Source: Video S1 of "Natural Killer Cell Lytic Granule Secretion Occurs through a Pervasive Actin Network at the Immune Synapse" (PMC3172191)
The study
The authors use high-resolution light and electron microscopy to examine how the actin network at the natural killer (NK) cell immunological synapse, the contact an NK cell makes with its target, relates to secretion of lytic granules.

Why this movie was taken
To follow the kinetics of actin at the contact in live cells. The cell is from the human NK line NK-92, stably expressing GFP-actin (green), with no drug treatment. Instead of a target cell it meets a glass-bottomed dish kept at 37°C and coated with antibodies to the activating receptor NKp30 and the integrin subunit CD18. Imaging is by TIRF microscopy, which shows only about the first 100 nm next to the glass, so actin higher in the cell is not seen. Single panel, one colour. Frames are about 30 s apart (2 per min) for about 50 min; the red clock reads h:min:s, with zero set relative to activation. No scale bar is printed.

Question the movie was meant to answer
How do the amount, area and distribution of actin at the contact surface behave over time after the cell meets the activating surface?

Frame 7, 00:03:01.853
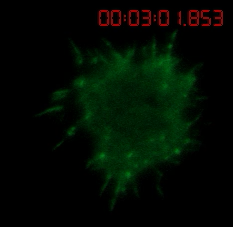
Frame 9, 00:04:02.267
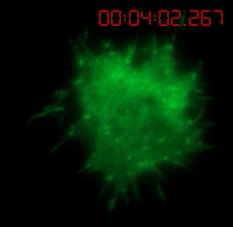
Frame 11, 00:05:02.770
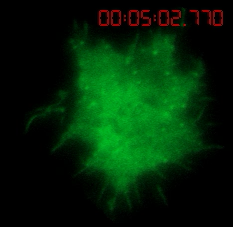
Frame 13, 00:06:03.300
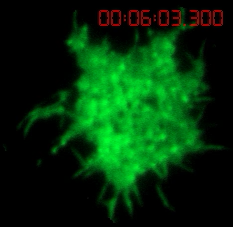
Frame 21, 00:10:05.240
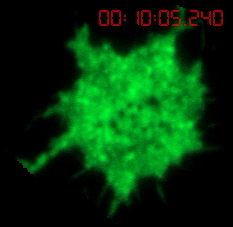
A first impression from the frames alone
One low-actin site outlives the surrounding network by far and predates it. Frames: a dim patch at 2:31 keeps its place relative to the footprint through hazy loading, the dense mesh and late dimming, and is still just visible at 49:54, while about half of the bright foci change within 30 to 60 s. Established: Arp2/3 foci in such cells turn over in under a minute on average, so random mesh pores should not last about 47 min. Inference: something excludes assembly there or lifts the cortex, such as an organelle (nucleus, centrosome, large vesicle), a membrane arch, or a patch with different receptor or adhesion density. The gap came before the mesh, so it was not cut out of a finished network.

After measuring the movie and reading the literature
A dim actin spot stays put fifty minutes
Under one spread killer cell, a patch about 1.5 to 2 µm wide stays low in labelled actin from about two and a half minutes to the end of a 50-minute movie, but weaker patches last too and a second cell has the same, so a dent in the cell's underside is the likeliest, untested, cause.

The test that would settle the cause, a membrane dye or reflection channel, cannot be run on this movie. What follows establishes a lasting dim site, not why it is dim.

As this NK cell spreads, actin appears as spots, then a dim haze, then a dense mesh. One patch right of centre stays dim. It is a clear hole from frame 6 (2:31), at 41% of its surroundings, and is still there at frame 100, at 55%. It is below three quarters of the local mean in 86 of 86 frames from 15 onward, the only site to be so. It moves with the image, so it is no camera shadow. Whether it began before frame 6 is unclear: the site measures low earlier, but among bright foci and with no visible hole.

The contrast with a fast network is overstated. Four weaker holes pass the same cut-off in 88-99% of frames, and the texture without the gap still correlates 0.35 after 32 min. Bright peaks last too. Brief flicker thus sits on a nearly static relief. The gap is the deepest of five holes in 89 of 95 frames, not a separate class. Video S2, the only other long recording opened, has two sites below the cut-off in 49 of 49 frames, so persistence is seen in 2 of 2 long cells.

My leading reading is a raised underside, about 50% likely. At frames 6-7 the dip in the haze is as deep as in the later mesh, which suits height or excluded volume. Against that, the dip is shallower at frames 4-5 and 9-11 (0.68 and 0.73), and clipped background may exaggerate it. Support comes from the same lab, which later found that uneven membrane topography in such NK cells mimics actin-depleted areas (PMC5835143). A coating defect is not excluded because outer fibres drift with the gap. An organelle is not excluded: no granule lay within five pixels of the S2 hole, but chance predicts about one, and more than chance lay within ten. Blocked assembly is possible and untested.

The source paper shows this gap unmarked, boxes the persistent S2 hole at one time point, and says most troughs did not appear to change, over five minutes. What remains new is modest: how long particular dim sites last, and that at least one precedes the mesh.

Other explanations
1. True long-lived local block of actin assembly at a flat membrane (receptor or adhesion patch), 17%. For: persistence; dip deepens when the mesh appears (0.73 to 0.47). Against: dip already 0.45 in dim haze at f6-7. 2. Glass defect or patchy coating, 15%. For: gap and outer fibres shift alike, so it may be glass-fixed; several static holes. Against: visible hole only from f6 although the contact already covered the site; both cells have one. 3. Organelle pressing on the cortex, 15%. For: would exclude diffuse GFP-actin. Against: no independent motion in 47 min; 0 of 314 LysoTracker detections within 5 px of the S2 hole, but chance gives only 1.2, and 22 lie within 10 px against a chance mean of 5.5, which is against 'no granules nearby'; the paper found the MTOC in no distinct clearance. 4. Random pore of a fast mesh, 2%: no other site meets 0.75 in all frames, though static texture makes long-lived minima commoner than the reader assumed. 5. Camera or illumination shadow, 1%.

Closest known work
Nearest: PMC5835143 (opened by passages), same lab, NK-92, same antibodies. Same: dim areas, attributed to uneven membrane topography by IRM. Differs: its clearances (up to 3 µm2) open and close rapidly, foci average 42 s; no 50-min tracking of one area in passages read. Left as new: duration and early onset of particular dim sites in 2 cells. PMC3172191 (source, opened): hypodensities, static troughs over 5 min; shorter. PMC3172219 (opened by passages): actin holes about 450 nm wide in activated NK cells; smaller. PMC4448150 (opened by passages): central actin loss in T cells that recovers by 15 min; larger and transient. PMC8587899 (opened by passages): IRM and 3D localisation of T-cell synapse topography; a way to test, not a match. PMC5995607, PMC6608937: search hits, not opened.

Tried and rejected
Camera or illumination pattern (rejected). Hopping minimum (rejected). Uniqueness of a lasting site (rejected). Cell-fixed against glass-fixed (failed to separate: all shifts alike). Granule exclusion from the S2 hole (not decisive; slight excess within 10 px). Equal depth in haze and mesh (holds at f6-7, fails at f4-5 and f9-11). S5 as a replicate (7 min, top minima near the ragged edge). My earlier draft said the holes keep the same ranking early and late; a check shows only the gap's rank is stable, so that is withdrawn. Nulls in a check included the holes themselves and early rows in a check included outside pixels; neither supports a claim.

